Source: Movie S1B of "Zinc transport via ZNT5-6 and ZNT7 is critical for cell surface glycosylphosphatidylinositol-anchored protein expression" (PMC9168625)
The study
The authors disrupt the zinc transporters ZNT5 and ZNT7, which supply zinc to the early secretory pathway, in cultured human cells and in medaka fish (Oryzias latipes), and test what this does to proteins held on the cell surface by a GPI anchor and to the fish.

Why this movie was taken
It is the wild-type control of a touch test done on medaka with different combinations of Znt5 and Znt7 alleles. The test was chosen because earlier zebrafish work linked genes for making GPI-anchored proteins to touch responses. A single wild-type medaka is filmed while a fine needle is used to touch it; the companion movie S1A shows wild-type medaka without the touch. Single panel; no fluorescent marker is described for this movie. Larvae in the matching figure are 7 to 8 days postfertilization; the movie's own age is not stated. Frame interval, duration and scale are not given, and many frames in the file are repeats.

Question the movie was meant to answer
How, if at all, does a wild-type medaka respond when touched with a fine needle?

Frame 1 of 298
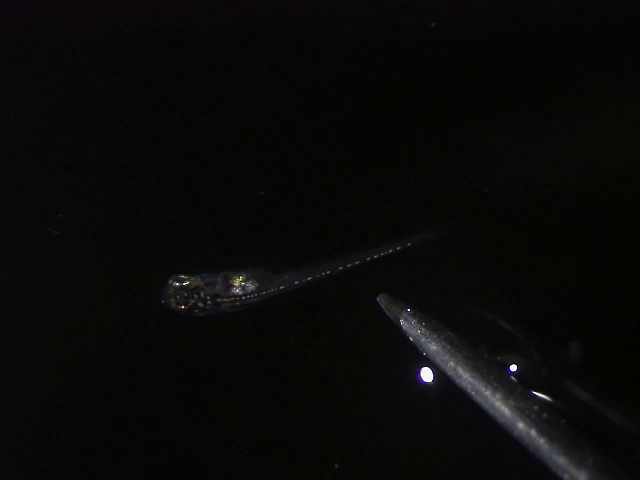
The wild-type medaka is probably resting before the stimulus. Its body is almost straight, with no strong bend of an escape or swimming stroke, though one frame cannot prove stillness. The needle lies beside the tail with a clear gap, so skin contact has not yet been made.

The transparent body shows mainly through light-scattering pigment cells: around the eyes, over the abdomen, and in a row, probably leucophores, that marks the trunk midline and will report how the body axis bends.

In fish larvae generally, touch excites sensory endings in the skin (trigeminal neurons on the head, Rohon-Beard or dorsal root ganglion neurons on the trunk and tail). They drive spinal interneurons and hindbrain reticulospinal cells such as the Mauthner neurons. Motor neurons then contract the muscle on one side, bending the body away within milliseconds, before alternating tail beats propel it off.

The test probes this whole chain. In zebrafish, loss of a GPI-synthesis gene leaves Rohon-Beard neurons with too few surface sodium channels to fire properly, blunting touch responses. ZNT5 and ZNT7 could matter here by supplying zinc to the secretory pathway. This animal has both transporters, so it sets the normal baseline.

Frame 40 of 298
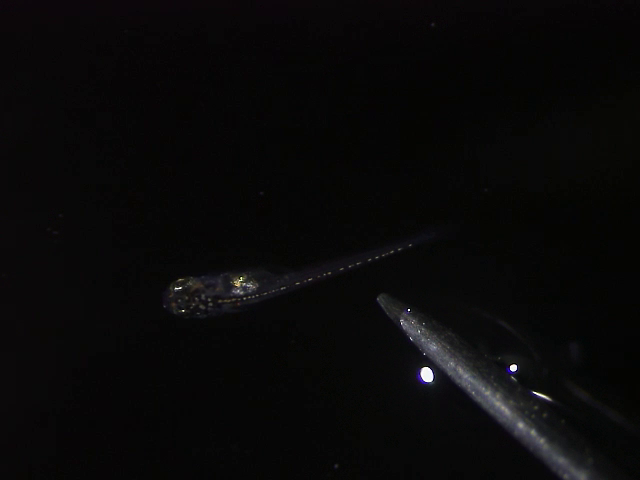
The medaka is still at rest, and the needle has not touched it. Its trunk and tail hold the same line with no bend or tail beat, which strengthens the earlier reading of a resting animal. The leucophore row would show any one-sided contraction of the trunk muscle as a curve, and it stays smooth.

The one small change is in the head, which seems to roll slightly about the body's long axis. The eyes and the pigment spots on top of the head shift relative to each other early in the interval, then hold while the tail stays in place. This could be a postural correction, in which inner-ear balance signals adjust fin or trunk muscle tone, or simply passive drift. The fins are not resolved well enough to tell.

Because the needle is stationary and clear of the skin, this is not a touch response. It suggests that a nearby still object alone does not make this fish flee.

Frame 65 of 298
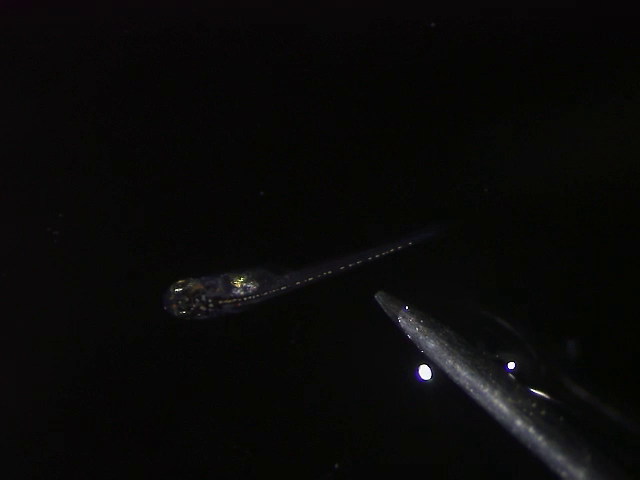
The medaka stays at rest, and its touch circuit has probably still not been given a stimulus. The leucophore row keeps the same smooth line, so neither side's muscle has contracted enough to bend the body.

The needle creeps slightly toward the trunk, by about 1% of a body length, but a clear gap to the skin remains. As it does so, near the end of the interval, the fish turns very slightly about its abdomen: the tail shifts away from the needle side and the head toward it, each by about half a percent of a body length. A stiff turn this small, in step with the needle, is probably passive, the body being nudged by water that the needle moves.

In fish larvae generally, lateral-line hair cells sense water movement and the eyes sense approaching objects, and both can trigger escape without contact. This small, slow shift evokes no escape, probably because it is too weak to bring the escape neurons to threshold. It does not yet test whether a faster approach would.

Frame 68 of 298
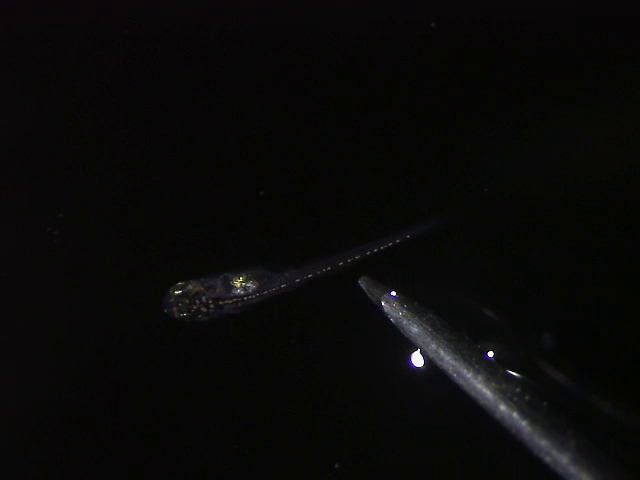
The medaka's tail swings further away from the needle as it advances, but this is not yet an escape. The whole body turns by about 2 degrees around its abdomen, like a stiff rod: the rear end of the leucophore row moves away by about 2.5% of a body length, the abdomen hardly moves, and the head shifts slightly toward the needle side. The row stays smooth and nearly straight, so little of this movement is bending.

The simplest explanation is probably passive: water pushed ahead of the needle, or an unseen touch on the fin fold, turns a relaxed body about its middle. The smaller turn that accompanied the needle's first creep supports this. A weak tail contraction on the far side could also make the head recoil this way. In fish larvae generally, a Mauthner-type escape bends the whole body strongly and swings the head away from the stimulus; here the head goes the other way.

A gap still separates the needle tip from the visible trunk, although the transparent fin fold could extend into it. Skin touch neurons have therefore probably not been activated yet, while lateral-line hair cells may already sense the flow.

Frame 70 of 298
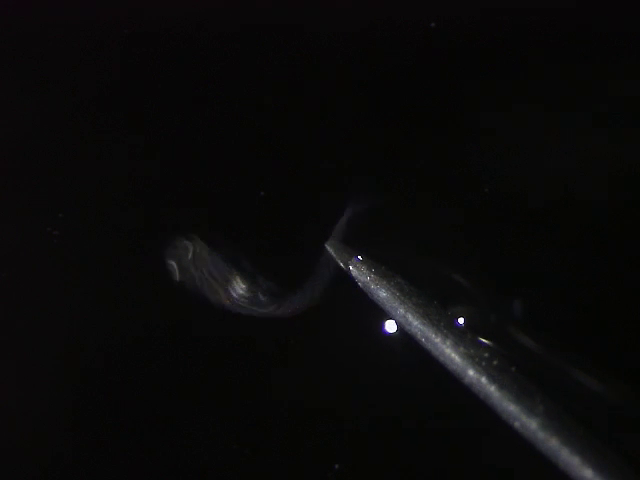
The medaka now makes a fast escape bend, the first clear response in this movie. Head and tail have both swung away from the needle side while the mid-trunk bows toward it, curling the body into a C. The motion is fast enough to smear the eyes and abdominal pigment into arcs and wash out the leucophore row within one exposure.

The bend must be largely active. A push on the tail alone would tend to turn the head the opposite way, as the slight turn just before did, so muscle on the far side has probably shortened along much of the trunk. In zebrafish larvae touched with a tungsten needle, the first turn is likewise away from the touched side [PMC4904276]. In fish generally, a Mauthner cell's crossed axon can drive such a C-start, but related hindbrain cells or spinal circuits can also do so, depending on where the skin is touched [PMC6449028, PMC4904276].

The needle tip now overlaps the tail, so touch is the likely trigger, although depth is unresolved and water flow sensed by the lateral line could contribute. The frames do not separate contact from bend onset, so latency cannot be judged. The earlier turn carried the head the other way, so it was probably not the start of this contraction.

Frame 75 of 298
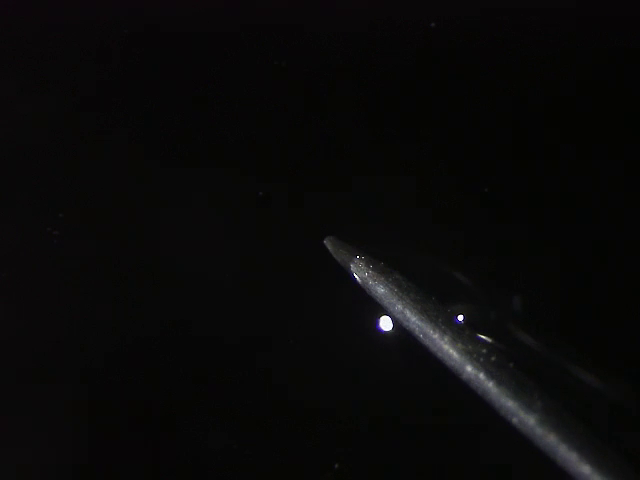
The wild-type medaka has escaped from the needle: the C-bend has given way to a rapid departure, and the animal has left the view. The fish is still curled in the same bend, in a repeated image, and then is gone in the next new one, so its direction, tail beats and speed cannot be read. If it left across the field, it covered at least about a body length between two successive new images.

The needle stays almost where it was, so it did not sweep the fish away. The fish probably propelled itself, with muscle on the opposite side contracting to unbend the body and push water backward. In fish larvae generally, this return stroke follows a C-start, and spinal circuits then alternate left and right contractions for swimming. A move in depth, out of focus or light, could also hide it.

The departure strengthens the reading of a true escape over a local flinch or passive deflection. In this animal, the chain from sensory input to muscle produces whole-body displacement, although touch and water flow remain unseparated as triggers.

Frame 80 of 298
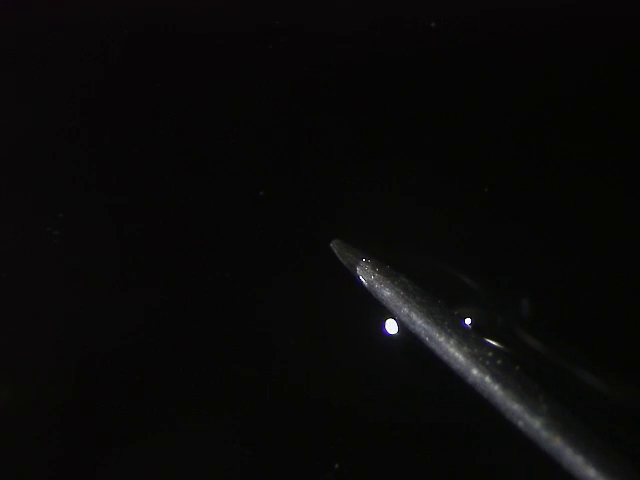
The medaka stays almost entirely out of view, so its escape was more than a bend followed by a quick return. A very faint pale patch now touches the edge of the view ahead of the fish's starting place, over a body length from the needle. It is probably a sliver of the animal, but it is too small to show which part or whether it is moving.

The needle draws back slightly along its own axis. That retreat means the needle is not pursuing the fish across the field, although a continuing stimulus outside the view cannot be ruled out.

The fish may still be swimming or may already have stopped beyond the field. In fish larvae generally, spinal rhythm circuits can keep tail beats going after the triggering touch ends, and the bout then stops by itself. Such a bout would probably carry this animal well clear of the needle, but its length, speed and number of beats cannot be read here.

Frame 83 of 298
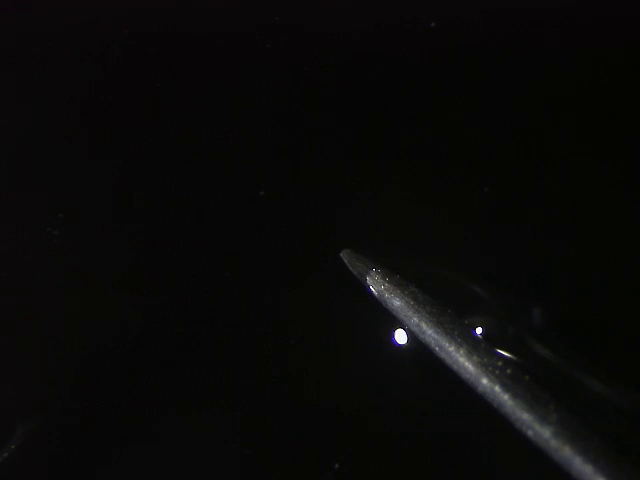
The medaka shows itself more clearly at the very edge of the view, more than a body length from the needle. A faint curved streak with small pale dots resembles part of its body with the leucophore row, most likely the tail, and replaces the faint patch seen slightly farther back along that edge. It is too dim and too cut off to confirm this, or to tell which end of the fish it is.

If it is the fish, the escape carried it across the field, which weakens the idea that it merely sank or rose out of focus. The change in what shows at the edge also suggests that the animal is still moving, either swimming or gliding. The needle keeps withdrawing, so it is not driving this movement by contact.

In fish larvae generally, spinal rhythm circuits outlast a brief touch, and a dish wall can turn a fleeing animal. Either could explain its place at the edge, but one partial view shows no tail beat or heading.

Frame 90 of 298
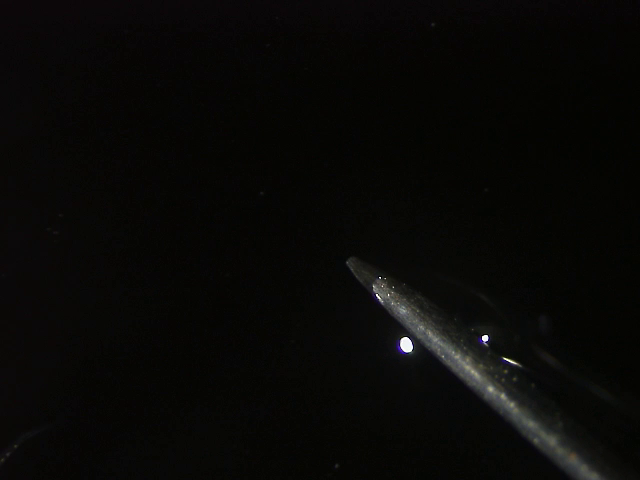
The medaka has probably almost stopped just outside the view, with only the end of its tail showing. The pale dots of the leucophore row stay nearly in place beside the edge, while the faint tapering part beyond them swings from a steep to a flatter line reaching further into view. Dots and taper together make the earlier identification as the tail more likely, and they suggest that the head lies outside the view, facing away from the needle.

Because the dots hardly move, the tail seems to change its curve more than the whole fish travels. The tail may be relaxing as muscle tension falls after a bout, or making a weak last stroke; water drag or a slight roll could look similar. Either way, this motion is far smaller than the escape bend and does not smear the dots.

In fish larvae generally, spinal rhythm activity fades within a bout without needing a stop signal from the skin. The needle is still withdrawing and far away, so renewed touch does not explain this movement.

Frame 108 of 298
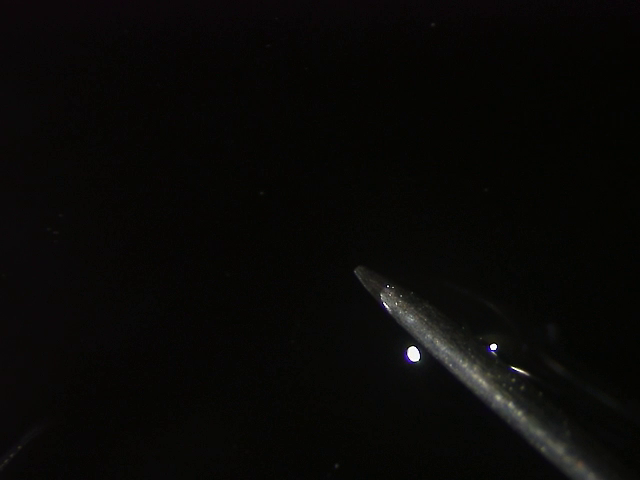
The medaka stays close to the edge of the view, so its escape has given way to near-rest with slow movement of the tail. The tail end straightens step by step through the interval, its tip turning back by roughly 10 degrees toward the line of the leucophore row. At the same time the dots creep tail-first into view by a little over 1% of a body length.

This slow return partly reverses the earlier swing. Its gradual, one-way course fits a curved tail springing back or relaxing after the last stroke better than repeated tail beats. The creep of the whole row could be slow backward drift, a slight turn of the hidden body, or gentle backing with the paired fins, which cannot be seen here.

The needle keeps withdrawing slowly, and the fish neither flees again nor returns to its starting place. In this animal, the strong response therefore appears brief compared with the quieter period after it, though the unknown frame interval prevents timing it.

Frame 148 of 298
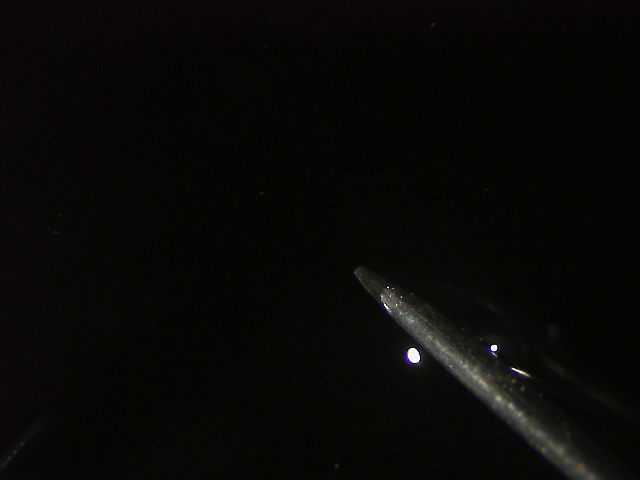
The medaka remains at near-rest at the edge of the view, but it is not completely still. The tail end finishes straightening, and the leucophore row keeps creeping tail-first into view, by about 1.5% of a body length over the interval. No tail beat or sharp bend appears.

The movement is smooth and does not reverse, so alternating tail contractions are an unlikely cause. Slow passive drift of a quiet body, a slight turn about the hidden head, or gentle paired-fin strokes would all fit.

The needle has also stopped withdrawing and stays far from the tail, so the fish is quiet without renewed stimulation. In fish larvae generally, spinal swimming circuits fall silent between bouts while the sensory and escape neurons remain ready for another stimulus. That probably applies here, but no second touch tests it. The head and paired fins remain out of view.

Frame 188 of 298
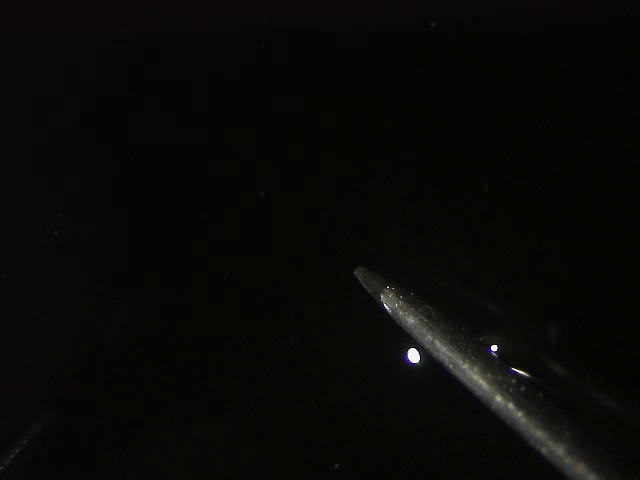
The medaka remains at near-rest at the edge of the view, with no new tail bend or beat. Its leucophore row continues to creep tail-first into view, by about 1% of a body length, while the tail end holds its straightened shape. The body therefore shifts as a unit, which fits slow drift or gentle fin strokes better than contraction of the tail muscle.

The motionless needle is still in the water, far from the tail, so its presence alone does not renew the escape, just as it did not start one before the approach. The escape was therefore probably tied to the needle's movement or contact. The continued quiet fits a single bout that ended by itself, but because the fish has not been touched again, it cannot distinguish a fish ready to respond from one that is briefly refractory or habituated. The head and paired fins are still out of view.

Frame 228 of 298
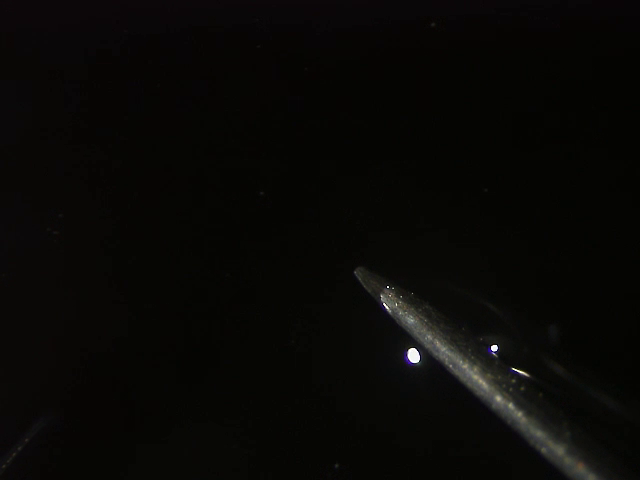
The medaka is still at near-rest at the edge of the view, with no new bend, tail beat or departure. The tail continues its slow creep into view, again by about 1% of a body length, which is why more of the leucophore row can be made out by the end. The row keeps its shape as it moves, so the shift gives no sign of a tail-muscle contraction; slow drift or unseen fin strokes remain likely.

The needle has not moved either, so the fish's quiet continues without any new stimulus. The longer it lasts, the better it supports an escape made of one short bout, with the spinal swimming circuits probably silent since then. It adds nothing about whether touch or water flow triggered the bout, and the hidden head and paired fins could still be making small movements.

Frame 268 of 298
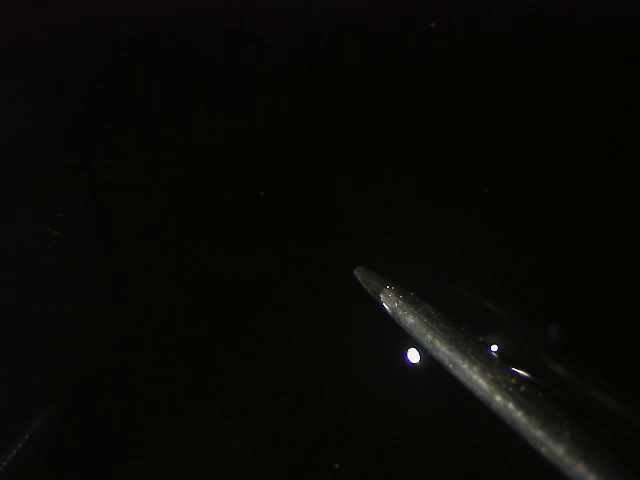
The medaka is still at near-rest at the edge of the view, with no new bend, beat or departure. Its tail keeps creeping at a similar slow pace, about 1% of a body length over the interval, but the direction has changed. The leucophore row now shifts more sideways than tail-first, so the hidden body is probably turning slightly as it drifts. A quiet body drifting, or small fin strokes, would explain this more simply than contraction of the trunk muscle, because the tail does not change its shape.

Because the needle remains still and far away, the fish is again quiet without a new stimulus. This fits spinal swimming circuits that are silent between bouts, but the tail alone cannot show whether the paired fins are making small balancing movements. The absence of a new bout also cannot tell us whether the escape neurons have regained full sensitivity, which would take a second touch.

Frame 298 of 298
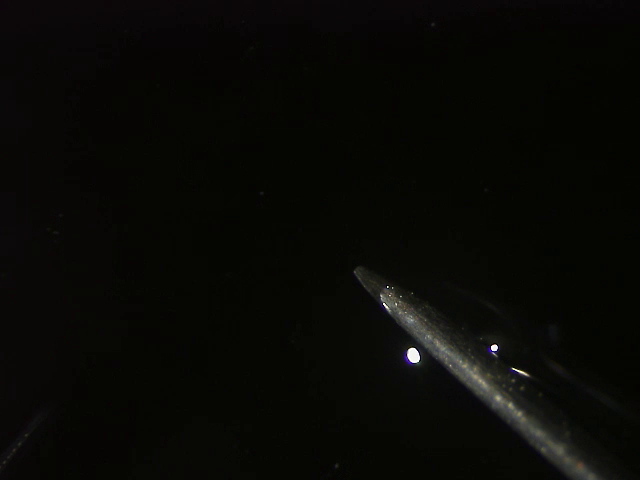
The medaka ends the movie at near-rest at the edge of the view, with no new bend or beat. The slow creep of its tail fades: the leucophore row shifts by only about half a percent of a body length, with a slight further straightening of the tail end, and is nearly still by the last images. This suggests drift or a small adjustment running down, not a new bout of swimming.

The whole sequence answers the test's question for this one fish: it did not flee the still needle, bent its whole body as the needle reached its tail, left the view and then became quiet without further stimulation. A working chain from skin or lateral-line sensory cells through spinal or hindbrain neurons to trunk muscle is the likely basis. Touch remains the likely trigger, although water flow was not excluded.

This is the baseline against which Znt5 and Znt7 mutants can be compared. The movie itself does not show that the response depends on these transporters or on GPI-anchored proteins.

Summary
In larval fish generally, skin touch neurons and lateral-line hair cells excite spinal and hindbrain circuits, including Mauthner cells. These contract trunk muscle on one side, then drive alternating tail beats.

Frame numbers are the only clock here. The wild-type medaka rested almost straight beside the needle through frame 65, apart from a slight early head roll and a tiny turn as the needle first crept closer. At frame 68, as the needle advanced, the whole body turned stiffly by about 2 degrees, tail away and head slightly toward the needle side, probably passively. By frame 70, with the needle overlapping the tail, head and tail had swung away from the needle side in a fast C-shaped bend. By frame 75 the fish had left the view.

A faint sliver, probably of the fish, touched the far edge at frames 78–82, and its tail showed there from frame 83. The tail end swung between frames 85 and 88, straightened slowly, and crept into view by about 5% of a body length between frames 108 and 298, without a tail beat. The sensory-to-muscle chain therefore probably produced one brief escape followed by quiet. The neurons themselves were not seen.

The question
The movie answers the question clearly for behaviour, but only partly for its cause. This wild-type medaka responded to the needle with a strong whole-body escape bend (frame 70), left the view (by frame 75), and then came to near-rest far from the needle (frames 108–298). Leaving the view is not itself proof of a touch response: the untouched wild-type fish in companion movie S1A also swims out of view, but over many frames and with gentle body waves. The sudden C-bend as the needle arrives, after rest beside it, is the stronger evidence.

Touch is the probable trigger, but depth is unresolved, and water flow or sight of the approaching needle could contribute. Latency, speed and tail-beat number cannot be measured. One fish and one stimulus cannot give a response rate, and the movie alone does not show that Znt5 or Znt7 is needed.

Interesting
First, the body turned before visible contact (frame 68), with the head moving opposite to its direction in the later escape. This favours a passive push by water, or an unseen touch on the fin fold, over an early start of the C-bend. In companion movie S4B a Znt5-/-;Znt7+/- fish also turns slightly as the needle reaches its tail, with no escape bend in the frames compared. Confidence is moderate. High-speed imaging with a side view, and lateral-line hair-cell ablation with neomycin, would test what the fish senses at this stage.

Second, the first bend turned the head away from the needle side (frame 70), yet the fish later lay ahead of its starting point, on the needle's side of its original body line (frames 83–298). A strong counter-turn or deflection by the dish wall could explain this. In companion movie S2B a touched Znt5+/-;Znt7+/- fish also ends on the needle's side. The displacement is moderately certain, its cause is not. Wide-field, high-speed tracking in a larger dish, with Mauthner cell ablation, would test it.

Third, quiet followed a single apparent bout while the needle stayed in the water, but the tail still crept slowly, first tail-first and later more sideways (frames 108–298). The creep is measured with good confidence; whether it is drift or gentle paired-fin backing is unknown, because the head and fins are out of view. The escape circuit may be ready, refractory or habituated. A wider view of the fins, and repeated touches at set intervals with spinal calcium imaging, would distinguish these states.

